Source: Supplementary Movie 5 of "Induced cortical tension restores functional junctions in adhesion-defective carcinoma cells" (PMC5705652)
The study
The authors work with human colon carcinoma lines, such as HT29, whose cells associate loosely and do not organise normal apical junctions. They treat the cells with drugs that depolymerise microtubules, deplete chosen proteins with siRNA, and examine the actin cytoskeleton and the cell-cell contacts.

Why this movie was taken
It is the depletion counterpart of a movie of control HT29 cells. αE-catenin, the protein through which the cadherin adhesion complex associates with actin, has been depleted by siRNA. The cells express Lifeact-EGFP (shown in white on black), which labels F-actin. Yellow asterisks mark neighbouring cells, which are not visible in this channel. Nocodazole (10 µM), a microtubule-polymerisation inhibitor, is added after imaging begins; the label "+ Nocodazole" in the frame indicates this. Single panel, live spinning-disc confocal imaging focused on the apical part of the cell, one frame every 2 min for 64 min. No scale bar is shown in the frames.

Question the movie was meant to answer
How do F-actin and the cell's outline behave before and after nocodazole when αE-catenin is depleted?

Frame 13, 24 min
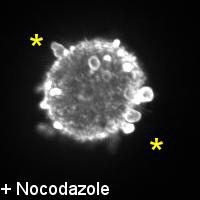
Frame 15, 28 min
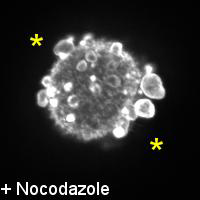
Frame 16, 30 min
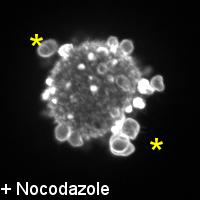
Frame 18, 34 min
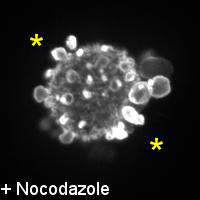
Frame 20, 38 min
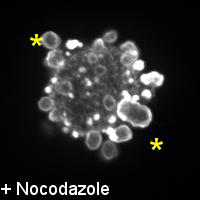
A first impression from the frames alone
A bleb-resistant, nearly straight dim edge with parallel F-actin spikes persists while the cortex above it fails. Frames: faint parallel spikes show between blebs at 24-28, 40-42 and 46-60 min. At 46-48 min they sit on a dim, nearly straight border outside the dense bleb masses, and a dim zone remains outside the bleb masses at 54-56 min. Some streaks at 40-42 min look gently curved, which would not suit taut fibres. Inference: the cell may have two mechanical zones, a blebbing apical cortex and a lower edge still attached to the neighbour or substrate. The spikes could be a residual form of the spike fringe in the control movie, retraction fibres, or filopodia. No dense cable forms, so strong junctional tension is not shown.

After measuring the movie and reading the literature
Thin actin spikes persist beside a blebbing cell
In one cell depleted of alpha-E-catenin and treated with a microtubule drug, a few faint actin spikes appear on the side facing a flat neighbour while the cell bubbles; some were there before the drug, and nothing shows that this side resists bubbling or is pulled tight.

What cannot be tested comes first. This is one cell in one optical plane, with no adhesion marker, no laser cut and no second αE-catenin-depleted movie. Attachment, tension and a separate lower zone are therefore untested.

The first reader saw faint parallel spikes on a dim, nearly straight edge facing the lower neighbour, and proposed a bleb-resistant zone still attached to something.

The spikes are real. Brightened crops show them at 24, 28, 40-42, 46-48 and 50-60 min, with clear peaks in several frames. They are about 1-3.6 µm long and point down-right. Radial ridges occur at the right/lower-right side in 15 of 21 frames from 24 min, 24 ridges against 6 at upper left and 6 elsewhere. The count is noisy, with 14 tangential hits at the same side. The paper's own 52 min panel shows the spikes.

The rest is weaker. The edge is straighter than a circle in three frames, by 1-2 pixels, and was about as straight before blebbing. It is not bleb-resistant: its sectors carry blebs in 10 to 20 of 21 frames, often hiding it. No single spike could be followed beyond 40-44 min.

Short spikes are already visible at 0-4 min, before the drug, on both sides marked as facing neighbours, and bright-field shows the cell abutting a flat lower-right neighbour. The best reading is ordinary filopodia or microspikes at that margin, seen between blebs. One measurement goes against its simplest form: lower-right detections rise from 0.33 to about 1.1 per frame after the drug, while upper-left ones fall. The outline shifts right at the same time, so movement, focus or uncovering may explain this; so may a weak remnant of the control response, for which the knockdown blot leaves room. Even then the rate is about 15% of the control's, which starts at zero and reaches over 7 per frame. Retraction fibres are unlikely, since width along the spike axis does not shrink.

The paper says such protrusions 'did not appear' and 'only bubbling occurred'. For the dense fringe this movie agrees; as an absolute statement it passes over a sparse set visible in its own figure. Fixed depleted cells in Supplementary Fig. 5f show blebs but no clear spikes. Among papers opened, the nearest outside the source describes retraction fibres on rounding cells. What remains new is a footnote from one cell. Counts in many depleted and αE-catenin-null cells, at contact and free margins with z-stacks, would show whether any spikes are drug-induced.

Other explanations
1. Weak residual form of the control's drug-induced junctional protrusions, from incomplete knockdown or αE-catenin-independent anchorage (about 22%). For: rate rises after the drug (0.33 to about 1.1 per frame), same contact-side logic, faint residual band in the blot. Against: some precede the drug, whereas the control has none then (0/frame); only about 15% of the control's rate; no inward edge shift.
2. Retraction fibres (about 12%). For: thin, parallel, on a rounded contractile cell. Against: the SE edge moves outward (20 deg edge 52 to about 64 px) while the W edge moves inward (53 to about 40), and width along the spike axis stays at 99-107 px.
3. Neighbour's actin or out-of-focus bleb membrane (about 6%). Against: neighbour not visibly labelled; bleb membranes appear as rings.
4. Compression artefact (under 5% for the main spikes; some detector hits near asterisks probably are). Against: axes near 35 deg, off the block grid; the published panel shows the same spikes.
5. A taut, bleb-resistant adhesive zone: bleb resistance is contradicted; tautness and attachment are untested.

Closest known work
Nearest: PMC5705652 (source, opened in passages and Fig. 6): the same movie; states that protrusions do not appear after αE-catenin depletion. Left as new: only the note that sparse contact-side spikes are nevertheless visible, in one cell.
PMC10165398 (opened in passages): interphase HeLa cells leave retraction fibres as they round by partial de-adhesion; similar spikes on a rounded cell, but no α-catenin loss, conditions chosen to avoid blebbing, and real retraction, which is not seen here.
PMC7339229 (opened in passages): microtubule depolymerisers cause Rho/ROCK blebbing with focal-adhesion reassembly in endothelial cells; no contact spikes in the passages read.
PMC7140442 (opened in passages): punctate junctions with straight actin fibres after EGF; different trigger.
PMC4742228 (abstract only): microtubule disruption activates E-cadherin adhesion in colon carcinoma cells.
The searches run found no report of contact-side spikes in α-catenin-depleted, nocodazole-treated blebbing cells; they match only titles and abstracts.

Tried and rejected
A first ridge detector repeatedly hit a compression edge near (23,49); near-axis ridges were dropped and the cut widened to 10 deg. Repeated hits at (142,137) and around (49,45)/(59,39), beside the asterisks, remain suspect. The first straightness fit was contaminated by the asterisk (sag 13-22 px) and was redone with masking. The NW strip modulation may be touched by the mask and is not used. Retraction fibres rejected as leading explanation: no shrinkage along the axis. Bleb resistance rejected. My own reading that nothing changes with the drug was tested and did not hold: the SE rate rose, so it was narrowed. Single-spike tracking failed; drift and cell movement could not be separated.

